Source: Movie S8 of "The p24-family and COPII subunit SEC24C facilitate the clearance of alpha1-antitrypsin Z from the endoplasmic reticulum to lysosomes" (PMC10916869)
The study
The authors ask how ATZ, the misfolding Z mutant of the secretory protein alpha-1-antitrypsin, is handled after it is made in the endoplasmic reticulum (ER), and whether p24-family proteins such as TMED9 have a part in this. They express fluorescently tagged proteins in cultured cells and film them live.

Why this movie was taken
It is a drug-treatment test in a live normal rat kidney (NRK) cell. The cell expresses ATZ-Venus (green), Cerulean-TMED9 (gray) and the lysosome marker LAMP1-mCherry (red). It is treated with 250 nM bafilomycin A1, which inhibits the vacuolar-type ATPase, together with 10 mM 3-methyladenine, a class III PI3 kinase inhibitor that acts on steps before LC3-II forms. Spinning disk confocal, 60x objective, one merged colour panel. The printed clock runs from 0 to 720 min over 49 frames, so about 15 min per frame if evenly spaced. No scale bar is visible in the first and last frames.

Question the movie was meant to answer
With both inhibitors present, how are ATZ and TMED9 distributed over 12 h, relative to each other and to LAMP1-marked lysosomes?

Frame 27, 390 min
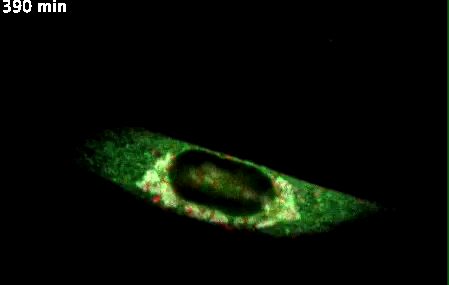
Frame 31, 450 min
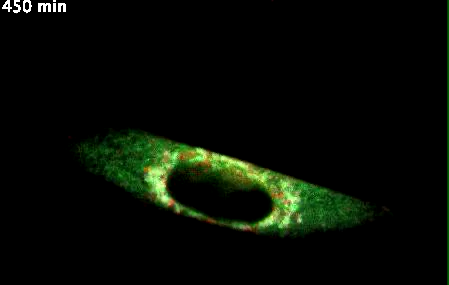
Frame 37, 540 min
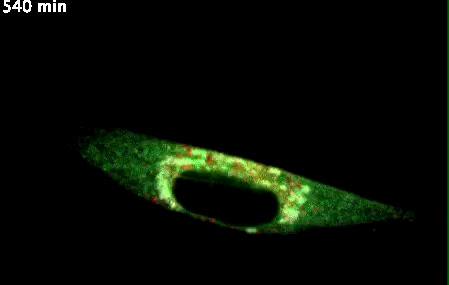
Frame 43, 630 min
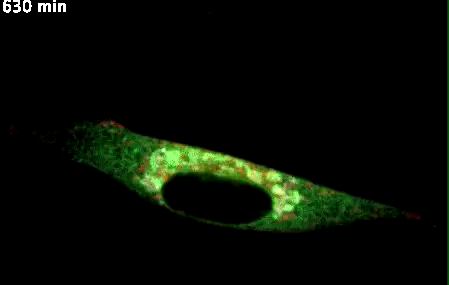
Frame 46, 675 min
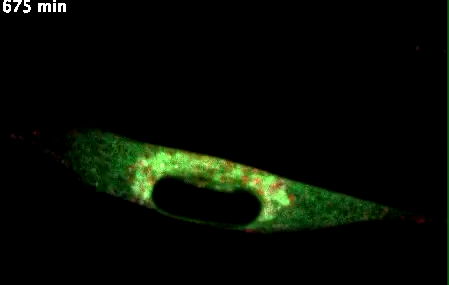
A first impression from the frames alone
ATZ builds up late in TMED9-rich membranes while a large ER pool remains. Seen: the perinuclear membranes become progressively richer in Venus relative to TMED9 after about 345 min and are strongly so by 630-720 min. The outer ER keeps a dimmer ATZ meshwork. My notes give ATZ as equal over and between TMED9 bodies until about 330 min and stronger over them afterwards. Inference: a slow fraction of ATZ enters a compartment already occupied by TMED9 and then cannot leave, or ATZ polymerises there slowly. The delay of several hours suggests that entry, conformational change or saturation of another disposal route is limiting.

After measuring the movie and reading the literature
Mutant protein fills TMED9 membranes hours after TMED9
In one drug-treated rat kidney cell, TMED9 gathered around the nucleus within about two hours while the misfolded protein ATZ built up there about five hours later; the paper already shows the end state, and the cause of the delay is untested.

In the one cell filmed with both drugs, ATZ does build up late in the TMED9-rich zone around the nucleus. Why it is late cannot be tested here: there is no pulse label, inert ER marker or polymer probe, and no second movie with both drugs.

I separated the merged colours (Venus = green minus blue, Cerulean = blue) and used unclipped Venus pixels. Perinuclear Venus stayed near 66-70 from 90 to 210 min, then reached 77 at 330, 93 at 450 and 106 at 630 min, while the distant ER stayed at about 50-58. Total Venus rose about 1.4-fold as Cerulean fell by a third, so bleaching exaggerates the colour change but does not create it. TMED9 came first: half-risen at about 105-150 min, against 435-465 min for Venus.

Several measurements go against the description or its reading. ATZ was not equal over and between TMED9 bodies until 330 min: it was enriched at 0-60 min, evened out near 180, then enriched again, and local correlation with TMED9 rose and fell rather than climbing steadily. About a third of the brightest TMED9 pixels were clipped at 180-225 min. The gain is zone-wide, gaps included, and its steepest part coincides with the nucleus changing focus and crossing the cell. LAMP1 signal there rose slightly too, although TMED9 fell.

The delay need not mean slow entry or polymerisation. Total ATZ climbs strongly in S11 and S6. In S6, one cell with bafilomycin alone, ATZ doubled over TMP21-rich, LAMP1-poor membranes within about 90 min, then partly declined. So in that cell neither 3-MA nor five hours was needed. I favour continued synthesis into a compartment with its exit blocked (about 50%, inferred). The flat phase from 90 to 210 min speaks against steady supply, and focus or thickness remains open.

The sequence repeats in 0 of 5 opened movies, none of which has both drugs. The paper reports the end state in its text and in Fig 3F, which shows 0 h and 12 h of this very cell; Fig 3G-I add ERGIC53 overlap. I found no time course there or in the supplement text. Pulse-chase work already shows Z-antitrypsin polymers accumulating over 4-12 h, and TMED9 entrapment of misfolded cargo is known for MUC1-fs. What is left is an order of arrival, seen in one cell, with ordinary explanations open.

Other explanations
1. Delayed, rate-limited entry or slow polymerisation (first reader), about 20%. For: lag of about 5 h; flat phase 90-210 min; published pulse-chase has soluble Z polymers peaking at about 4 h and insoluble ones still rising at 12 h. Against: ATZ already enriched there at 0-60 min; S6 fills in about 90 min. Polymer or mobility test impossible here.
2. Cell shape, thickness or focal plane, about 20% as main cause, probable contributor. For: nucleus migrates and changes focus at 345-450 min, around the steepest rise; the gain is zone-wide; LAMP1 in the zone also rises, about 37-45 to 48-54. Against: TMED9 in the zone falls while Venus climbs, and Venus continues upward (93 to 106) after 450 min. No inert lumen marker, so not excluded.
3. Display artefact (Cerulean loss, clipping), about 5% as sole cause. It exaggerates V/B and hides early ATZ but does not produce the rise in unclipped Venus.
4. Waning or off-target 3-MA, or bafilomycin-slowed secretion, about 5% as sole cause; untested.
5. ATZ entering lysosomes, disfavoured but not clean: local Venus-LAMP1 correlation was weakly positive at 420-480 min (up to 0.27, apart from 0.13 at 450), near 0 at 510-570, then about -0.2 from 600 min; in S5 it reaches up to 0.62 late.

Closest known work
Nearest: PMC10916869 (source; opened): same cell and same end state; left as new is only the order of arrival in 1 cell. PMC8436759 (opened): pulse-chase in CHO cells, soluble Z polymers peak at about 4 h and insoluble ones still rise at 12 h, so slow Z-antitrypsin accumulation is known; no TMED9, 3-MA or localisation over time seen in the passages read. PMC8149808 (opened): polymerogenic antitrypsin leaves the ER with LMAN1/SURF4, and blocking ER-Golgi transport raises polymers over hours; different mutant and receptors. PMC11414720 (opened): TMED9 oligomers entrap misfolded MUC1-fs in the early secretory pathway; same idea, other cargo. PMC12052135 (opened): NRK cells, TMED9 and misfolded GPI-anchored proteins, bafilomycin and 3-MA used; not ATZ loading. PMC11169228 (opened): ATZ delivery to LAMP1 bodies under bafilomycin; no p24 in the passages read. PMC8993113 (not opened; abstract): Z polymers turn solid in the ER.

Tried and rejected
Bleaching as sole cause: rejected, Venus rises in its own right. Clipping as sole cause: rejected with the B 60-100 window. Lysosomal entry: disfavoured by the late negative Venus-LAMP1 correlation, though it was weakly positive at 420-480 min; S5, a visible positive, reaches 0.62. Top-12% analysis of S5 and S6 was too clipped to date anything, so S6 was redone with B 50-100 and clipped pixels removed. S7: window Venus 78 to 112, but LAMP1-contaminated and few pixels. Searches on prolonged 3-MA and on bafilomycin and the Golgi gave nothing directly usable.

